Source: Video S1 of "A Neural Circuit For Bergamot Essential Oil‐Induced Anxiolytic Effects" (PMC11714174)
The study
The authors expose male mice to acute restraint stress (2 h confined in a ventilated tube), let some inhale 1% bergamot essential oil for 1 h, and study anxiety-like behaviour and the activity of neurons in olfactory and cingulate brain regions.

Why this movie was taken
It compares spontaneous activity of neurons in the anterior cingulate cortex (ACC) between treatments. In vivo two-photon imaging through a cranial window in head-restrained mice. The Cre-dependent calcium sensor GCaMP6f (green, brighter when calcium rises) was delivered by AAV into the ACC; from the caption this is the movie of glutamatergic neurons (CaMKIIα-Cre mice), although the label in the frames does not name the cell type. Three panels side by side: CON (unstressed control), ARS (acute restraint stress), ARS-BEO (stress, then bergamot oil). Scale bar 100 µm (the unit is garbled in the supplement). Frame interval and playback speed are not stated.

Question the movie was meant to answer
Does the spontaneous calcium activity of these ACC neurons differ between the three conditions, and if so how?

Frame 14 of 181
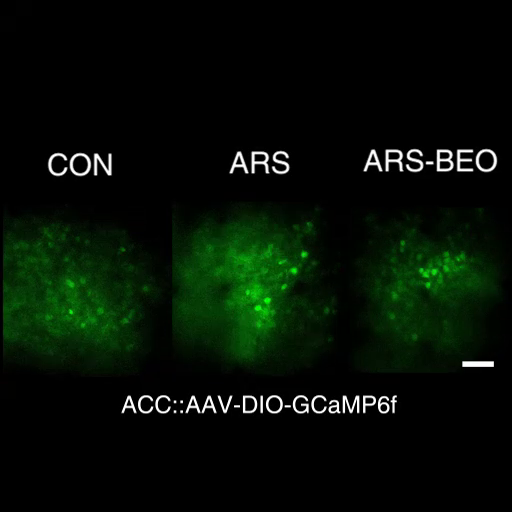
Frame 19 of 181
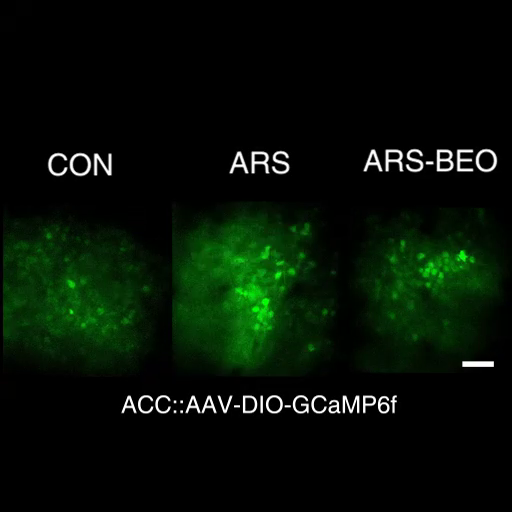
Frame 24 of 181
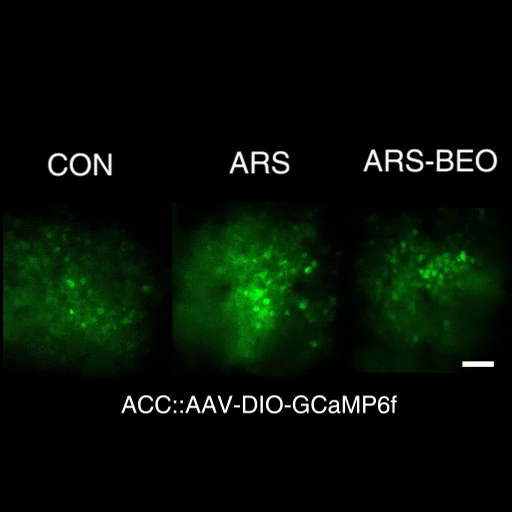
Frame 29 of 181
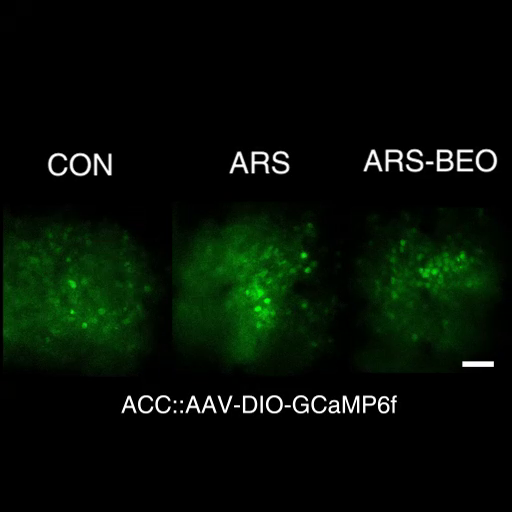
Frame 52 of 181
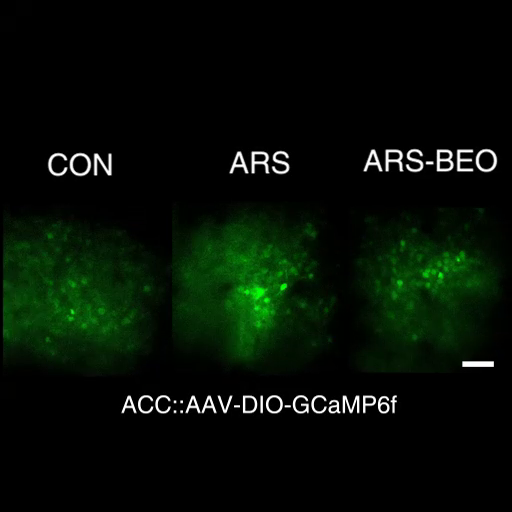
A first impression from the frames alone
A chain of neurons lights in spatial order, outward, then inward, then outward again. Seen: at 11-16 the gap-edge soma leads and the outermost soma peaks last. At 29-52 the order reverses: outermost soma at 29, its inward neighbour at 37, the next soma in at 47, the gap-edge soma at about 49-52, then the near end of the cluster. By 57-62 the gap-edge soma is fading while the outer pair is bright, as if activity ran outward again. Much of this falls in 42-62, when all fields hold still, so refocusing is a poor explanation for that part. Inference: these cells may form a recurrently wired path, or be reached in turn by a slowly moving input or neuromodulator, since the steps take many frames. Against this, the cells are few, a soma off the chain also flares at 42, and chance ordering is possible.

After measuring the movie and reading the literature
Apparent back-and-forth neuron relay is chance ordering
Four neighbouring brain cells of a stressed mouse do flash one after another once, from the outside in, but the claimed outward passes before and after are not in spatial order, and randomly time-shifted flashes give about as many ordered runs.

The first reader saw four neurons at the edge of a dark gap in the stressed mouse light in turn: outward, then inward, then outward. If true, activity would be shuttling along a small cortical path. First, the tests against it: only 1 of 3 claimed passes is ordered, and the number of ordered runs does not exceed chance. A calcium-independent marker and a longer recording, which would settle focus and repetition, do not exist here.

The flashes themselves are real. After registration and background subtraction, each cell shows eight separate calcium events. From frame 27 to 62 no onset falls on a frame-to-frame shift above 0.44 px.

The middle pass is as described: the outermost cell starts at 27, the next at 36, the next at 44, the gap-edge cell at 49, and the near end of the cluster at 52. The first pass is not outward: the second cell is dark at 11-16 and fires last, at 18. Nor is the third: after the gap-edge cell at 49 come the two outer cells together at 54-55, then the second cell at 58. Still frames several steps apart hid this.

One ordered pass is expected from cells this active. Shifting each cell's events independently gives about two ordered runs per movie, as observed (P=0.50-0.65); 32-39% of shuffles contain one in the same window, 23% an inward one. Changing the allowed step or adding the cluster cell does not help (P=0.25-1.0). Across the field, 249 of 1445 path-like cell sets have a run, against 278 in shuffles, and lag does not grow with distance (r=-0.008). The test would find a path used by about half the events (88% power) but would usually miss one used once or twice (8-28%). Events decay slowly, by a median 7 frames, so successive flashes overlap and may look like a moving front; that step is inference, and the cause of the events is untested.

The two outer cells start together four times against one expected (P=0.013), but with unedited onsets this is three (P=0.053), and none of 54 neighbouring pairs passes the same threshold. Shared input is a weak lead only.

The paper compares mean activity; I found no analysis of order. Its Fig. 5A appears to show this field, with three of the four cells circled. The second movie is too sparse to test. The nearest known slow sequences, in entorhinal cortex, rest on hundreds of cells and many repeats and are explicitly not travelling waves. I conclude the back-and-forth chain is chance ordering.

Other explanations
1) Recurrently wired path, or slowly moving input or neuromodulator: about 0.04. For: one clean inward pass. Against: 0 of 2 outward passes ordered; order rate equals shuffles; flanking cells I (265,253) and F (296,257) fire at 41-42, between C and B, out of place; no lag-distance relation. Wiring and neuromodulator cannot be tested from this clip.
2) Common input to the outer pair C-D: about 0.2 as a separate small effect. For: onsets within 1 frame 4 times vs 1.0 expected (P=0.013), within 2 frames 5 vs 1.6 (P=0.009), trace correlation 0.52. Against: with unedited automatic onsets it is 3 coincidences, P=0.053; 0 of 54 neighbouring pairs reach 0.013 (0.7 expected); the pair was picked after the fact.
3) Refocusing or movement: about 0.03 for 27-62. For: frames 12, 18 and many late onsets sit on larger steps; field-wide rises at 18-22 and 64-70 come with displacement. Against: no coincident movement in 27-62. Pure axial movement cannot be excluded without a calcium-independent marker, which does not exist here.
4) Display or compression: about 0.01; frame 1-5 blur and block artefacts do not make single-cell rises this large.

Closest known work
Nearest: PMC10781645 (opened), minute-scale sequences in medial entorhinal cortex. Same: slow cell-by-cell ordering in calcium imaging. Differs: hundreds of cells, many repeats, beats shuffles, explicitly not travelling waves, and not found in visual cortex or parasubiculum. Nothing is left as new here, since the order does not beat chance.
PMC12999172 (opened): mPFC sequences appear with task learning, not before training; shuffle-tested, sub-second.
PMC5919951 (opened): dorsal ACC layer 5 two-photon, raised spontaneous activity in neuropathic pain; no sequences in passages found.
PMC10262506 (opened): ACC calcium imaging during itch; no spatial order in passages found.
PMC2599887, PMC3689151 (openings only): significance and repetition of activity patterns.
PMC11714174 (source, passages read).

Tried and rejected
First registration call failed on a library argument; redone with a cross-correlation that recovered a known (1.5,-2.3) px shift. Varied step limits (8, 10, 12, 15 frames), added a fifth cell, jittered onsets, tested all 24 orders, chains in all six panels and lag against distance: none favours a chain. Coincidence by distance: ARS excess is modest (ratios 1.1-1.3, significant at 15-25 and 40-70 px); CON has an excess at 6-15 and 40-70 px; S2 ARS and BEO show strong excess, so the test can detect structure, though movement was not separated from activity there. A first estimate that C-D share input (0.45) was lowered to 0.2 after a check. Not run: calcium-independent marker, longer recording (neither exists); Fig. 5B was not digitised.

